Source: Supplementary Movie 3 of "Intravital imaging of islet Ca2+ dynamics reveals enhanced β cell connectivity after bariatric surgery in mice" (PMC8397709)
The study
The authors transplant pancreatic islets into the anterior chamber of the eye of mice fed a high-fat, high-sucrose diet, perform vertical sleeve gastrectomy (VSG, a bariatric operation) or a sham operation, and image the same islets in the living, anaesthetised animal before and for weeks after surgery to follow β-cell calcium.

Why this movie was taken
It is cited for an islet in a sham-operated mouse, 10 weeks after surgery. The donor islet is Ins1Cre:GCaMP6f, so its β cells express a calcium sensor (green, brighter when cytosolic calcium rises). Single panel, one islet, spinning disk confocal, x20 water-dipping objective, under isoflurane; mean blood glucose in this cohort was about 12.5 mmol/L during imaging. Recordings were made at 3 frames per second, with focus adjusted by hand to counteract movement; no clock or scale bar is printed, and whether the file keeps every recorded frame is not stated.

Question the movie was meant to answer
What is the calcium activity of β cells across the islet at this time after sham surgery?

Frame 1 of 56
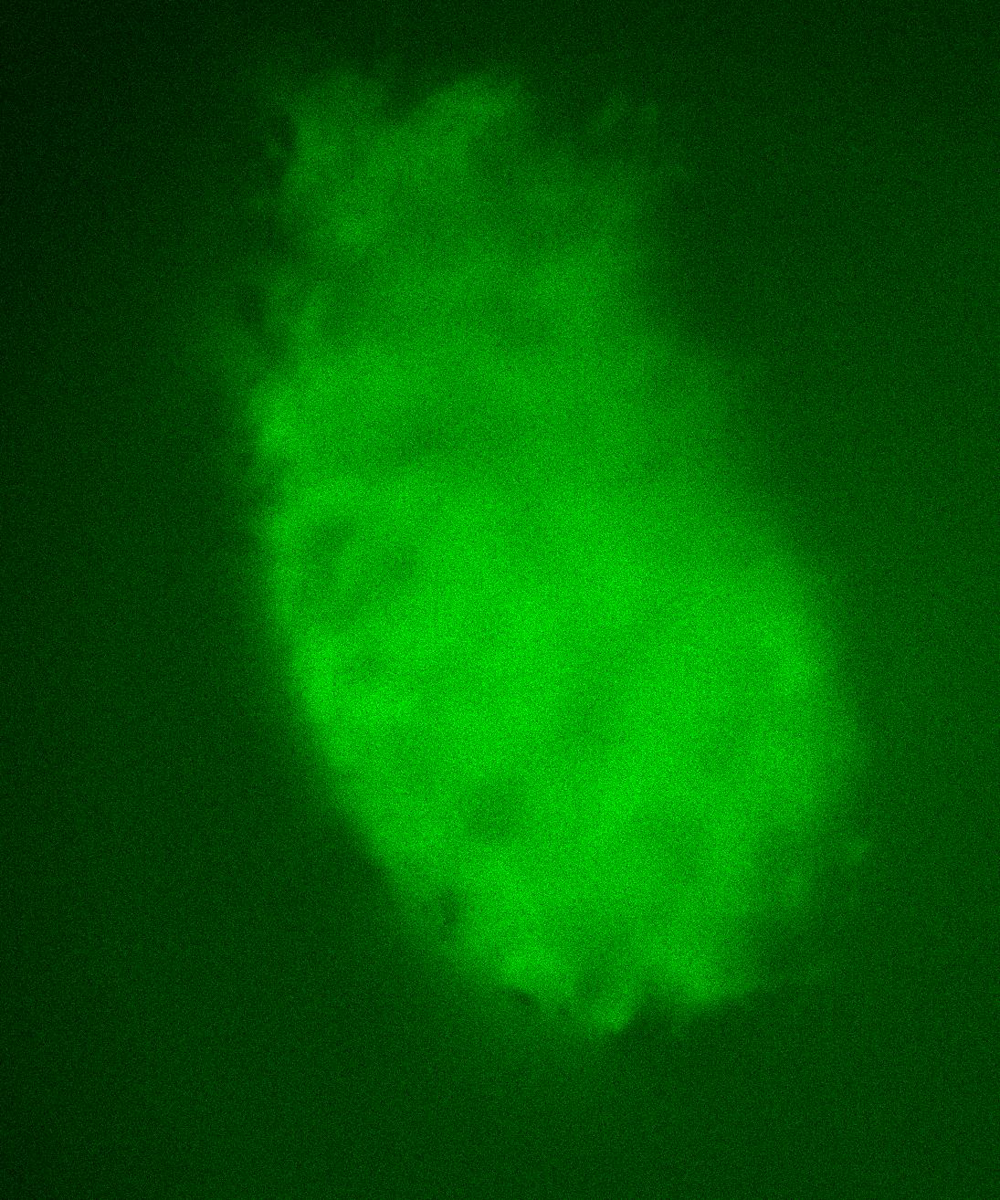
This is a donor islet living on the eye of a sham-operated, diet-fed mouse. In such grafts, host vessels usually grow in, so the β cells sample the animal's own blood glucose. A β cell normally turns glucose into ATP, which closes KATP channels. The membrane then depolarises, voltage-gated calcium channels open, and the rise in cytosolic calcium releases insulin. Connexin36 gap junctions couple neighbouring β cells, so in healthy islets calcium rises as shared pulses or waves. At about 12.5 mmol/L, the cohort's mean, glucose is high enough that healthy β cells would be expected to fire. The movie therefore asks whether these cells still respond, and whether they do so together, ten weeks after an operation that left the stomach in place.

In this frame GCaMP6f signal fills most of the islet, so β cells expressing the sensor make up much of its body. No isolated cell or sector stands out as strongly active. Dim patches within the body are probably vessels or cells lacking the sensor, though quiet β cells could look similar. One end is dimmer and ragged, perhaps because it lies out of focus or carries less sensor. Brightness at a single instant mixes sensor level, depth and calcium, so whether calcium is resting or steadily raised can only be judged from later changes.

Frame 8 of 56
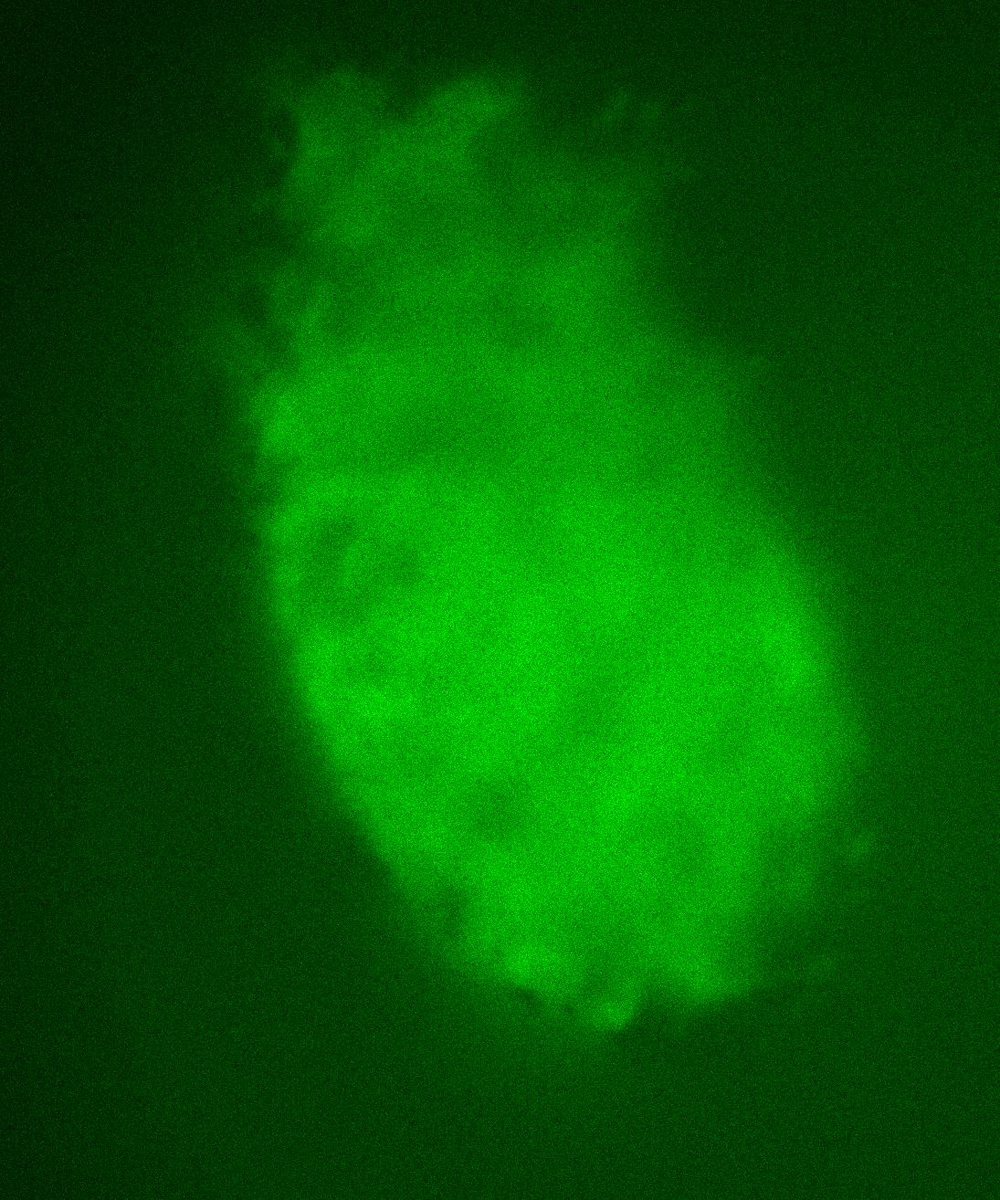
A small group of β cells on the wider flank may be raising calcium, while the rest of the islet holds steady. The group barely stands out at first, then brightens above its neighbours at the end of the interval, with the flank as a whole gaining about 6% of GCaMP6f signal over background. The body and the dimmer ragged end keep their level, and no wave crosses the islet. The islet lies in almost the same place and is as sharply focused as at the start, so sideways movement does not explain the change, although a slight tilt could alter which flank cells are in focus.

The one brief change seen everywhere, a softening of the whole islet that reverses by the next frame, blurs its edges and the dim patches together, so it is tissue moving out of focus, probably with a breath, and not a shared calcium pulse.

If every recorded frame was kept, only about two seconds have passed. Islet oscillations usually last many seconds to minutes, so the remaining cells could be silent, between pulses, or sitting on a sustained plateau.

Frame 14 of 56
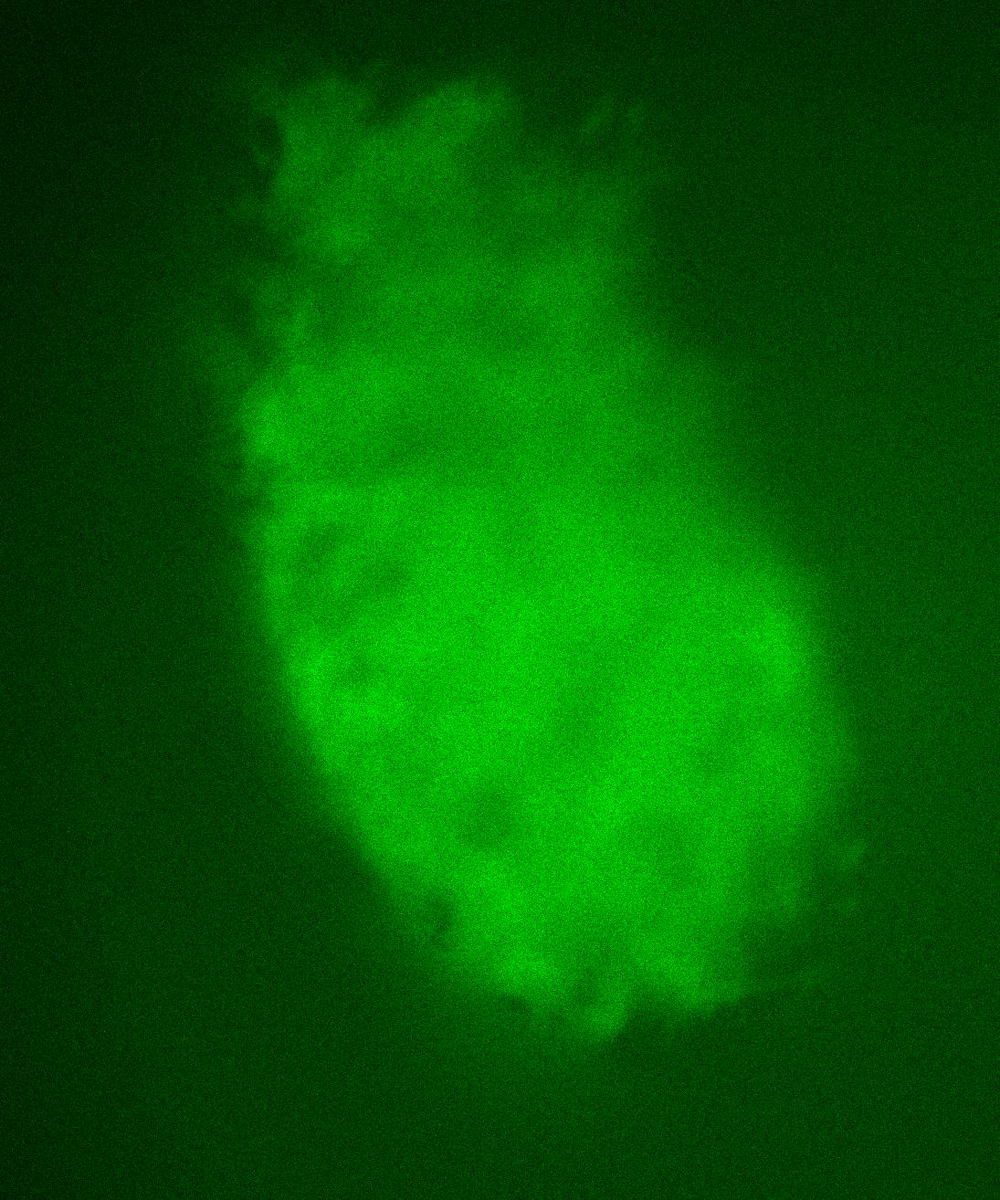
The flank group stays bright, peaks near the end of the interval and then begins to fade, while the body and ragged end hold a level GCaMP6f signal. This is slower than the movement: the group stays above its neighbours on both sides of a focus lapse and loses half of that excess only afterwards. A local calcium rise, held for about two seconds at the recording rate and now starting to reverse, is a reasonable reading. The islet begins to slide sideways just as the group fades, so a change of tilt or depth is not excluded.

Partway through, the whole islet shifts and softens again, then regains its detail. A second such lapse, six frames after the first, fits breathing or another movement of the eye better than calcium, which would change brightness without displacing the tissue.

No wave leaves the flank for the rest of the islet. If the group is firing, its activity stays local, and either weak coupling or unresponsive neighbours could confine it.

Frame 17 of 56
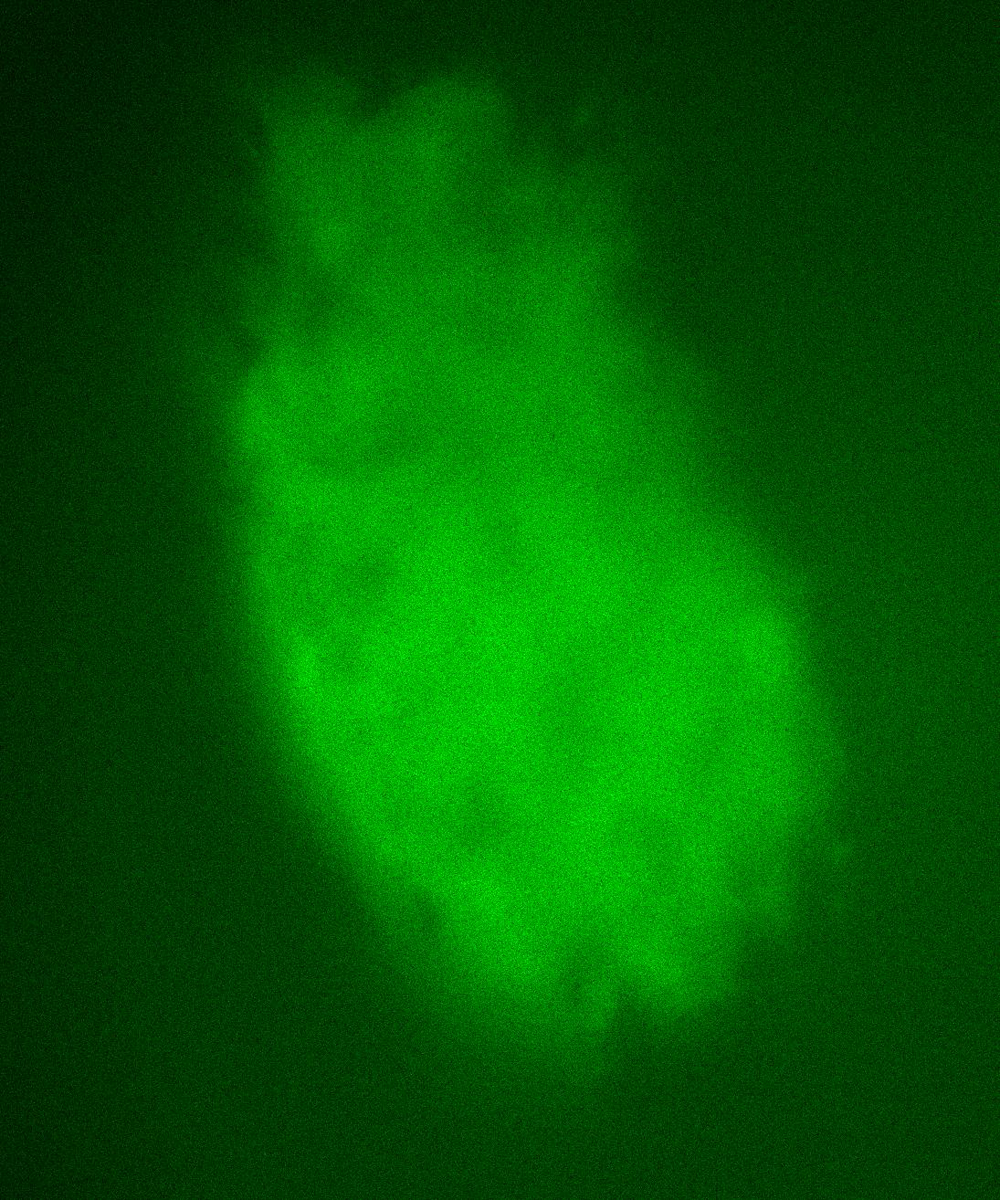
The flank group keeps losing signal, its excess over its neighbours dropping by about half, while the islet shows no shared calcium pulse. GCaMP6f signal stays level across the body. The islet is sliding sideways during this interval and softens in its last frame, so these few frames alone cannot separate falling calcium in the flank cells from a change of depth.

In that last frame the ragged end dims, fine detail at both ends fades, and the dim patches blur while staying in the same arrangement. A calcium change would alter brightness within cells without displacing vessels and edges together, so this third lapse is again tissue leaving the focal plane. It comes six frames after the second, as the second followed the first, and that regular spacing of about two seconds strengthens the case for breathing under isoflurane.

The dimming of the ragged end should therefore not be read as its β cells falling silent. The body keeps its signal, so no shared pulse has begun or ended there. At the recording rate only about five seconds have passed, and silence and a sustained glucose-driven plateau remain indistinguishable for most of the islet.

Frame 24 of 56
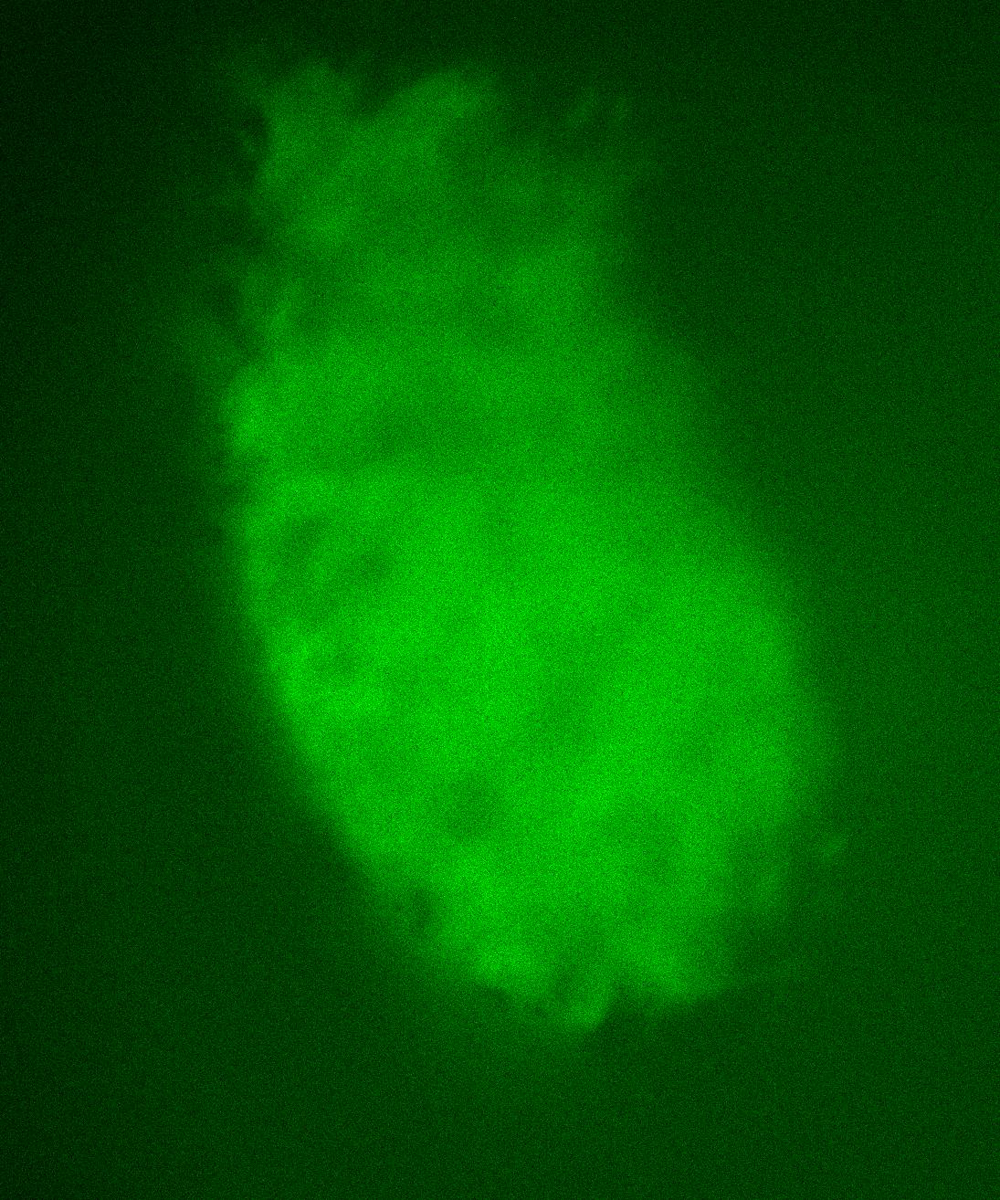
The β cells of the flank group appear to be letting calcium fall, while the islet as a whole shows no shared pulse. The group still stands out slightly as focus returns, then merges with its neighbours within about a second at the recording rate, completing a decline that began several frames before. It stays dim through another full cycle of movement, when detail elsewhere in the islet sharpens again, so defocus alone explains this poorly. Calcium falling as voltage-gated channels close is plausible; a lasting change of tilt along this flank remains possible.

Cells beside the notch at the narrow tip, opposite the ragged end, behave differently. They change with the movement and stand out again by the last frame, so depth explains them.

The body dims by about 4% over the interval, shallow and without a wavefront. Drift of the plane, light loss or a small shared fall in calcium could each cause that.

The islet loses focus again five frames after the previous lapse, supporting breathing over an isolated eye movement. A single local decline cannot establish weak gap-junction coupling, but it gives no sign of calcium passing to the neighbours.

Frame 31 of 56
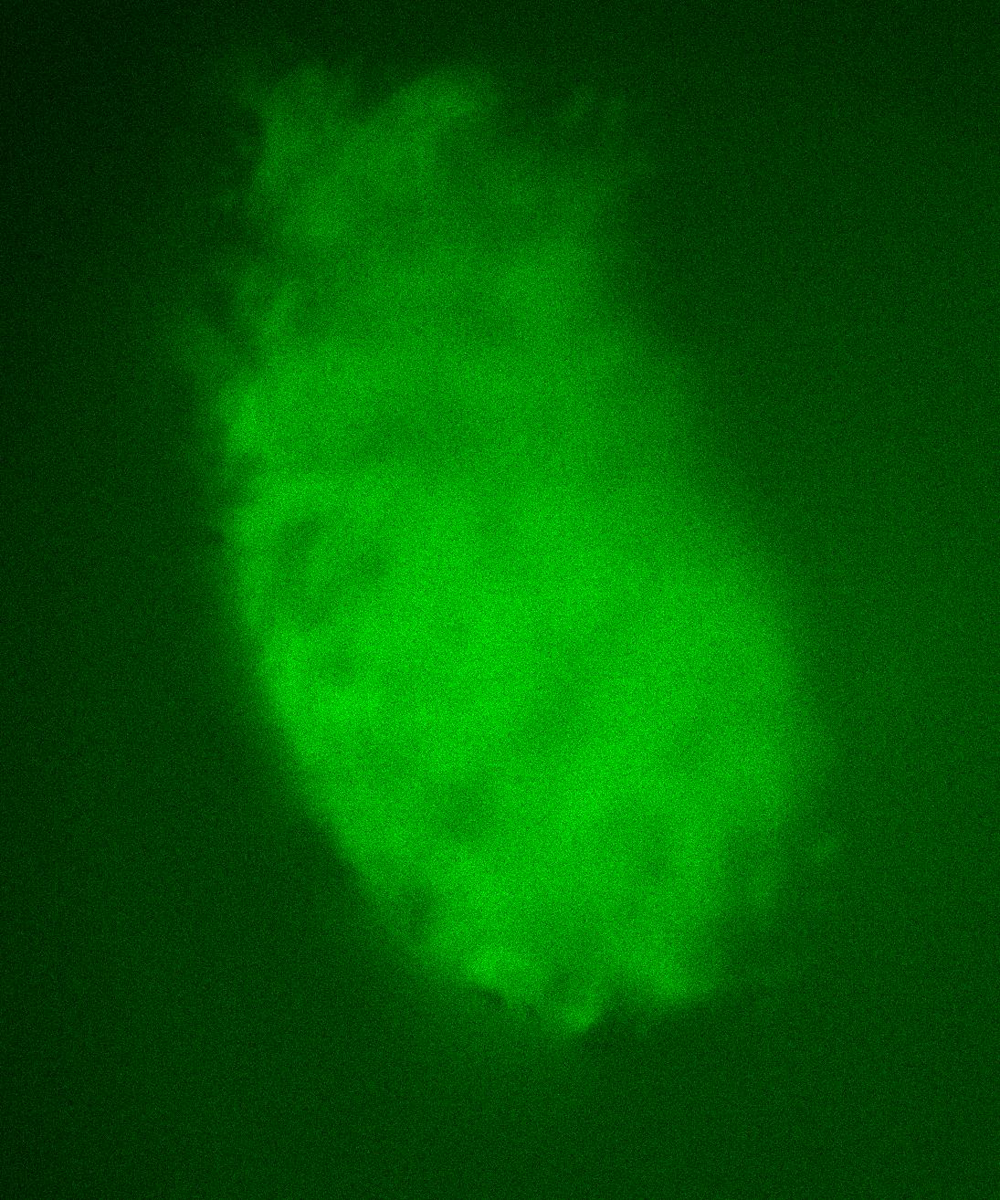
The β cells show no new calcium event. GCaMP6f signal stays almost level through the body, no wave passes between neighbours, and no cell fires alone. The flank group remains as dim as its neighbours whenever detail returns, which fits a local calcium decline that has finished better than a depth change that comes and goes; a lasting tilt is still possible.

The small group beside the notch at the narrow tip stands out, fades and stands out again, but it does so as the islet slides and softens and then recovers. Its signal therefore follows the depth of tissue in focus. At the recording rate the movement cycle lasts five to six frames, about 1.9 seconds, plausible for slow breathing under isoflurane.

About ten seconds have now passed without a shared pulse. Fast synchronous bursting looks increasingly unlikely, but slow oscillations, sustained raised calcium and silence all remain possible, because no low-glucose baseline shows what resting signal looks like here.

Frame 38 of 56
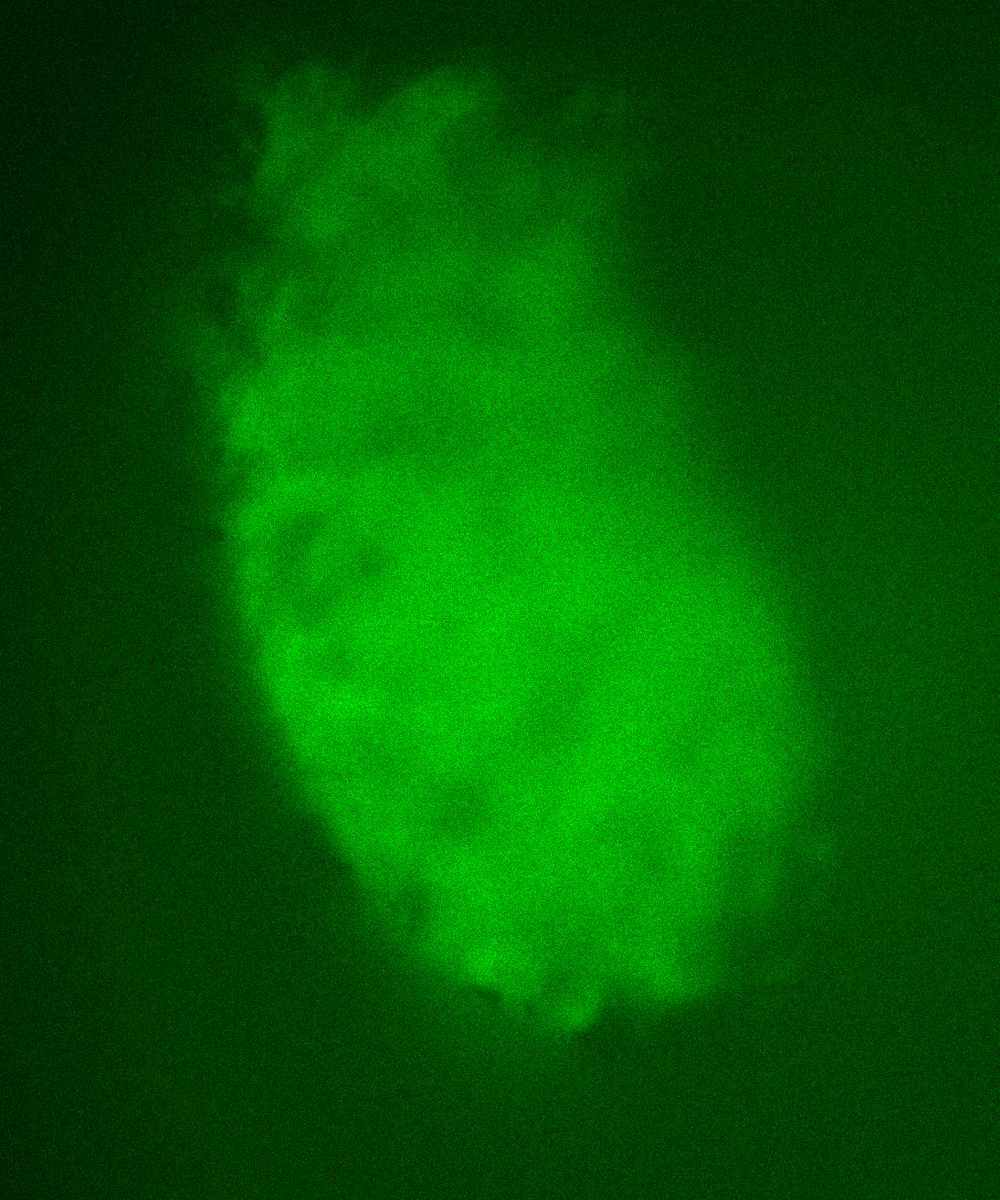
The β cells still show no calcium event: GCaMP6f signal stays level across the bright body and the ragged end, no wave passes between neighbours, and no cell fires alone. The islet goes through another cycle of movement, softening, shifting sideways with its detail restored, returning, then softening slightly again about five frames after the first lapse. The group beside the notch fades and reappears with that cycle, which further supports changing depth, probably from breathing, over repeated calcium firing.

At the recording rate, about twelve seconds have passed with no shared pulse starting or ending. Uniform signal is not evidence of coordination: gap-junction coupling can be judged only when cells change calcium and neighbours follow or fail to follow. Weak glucose responsiveness after prolonged diet feeding could leave the cells quiet, but a sustained plateau or a long gap between slow pulses would look the same.

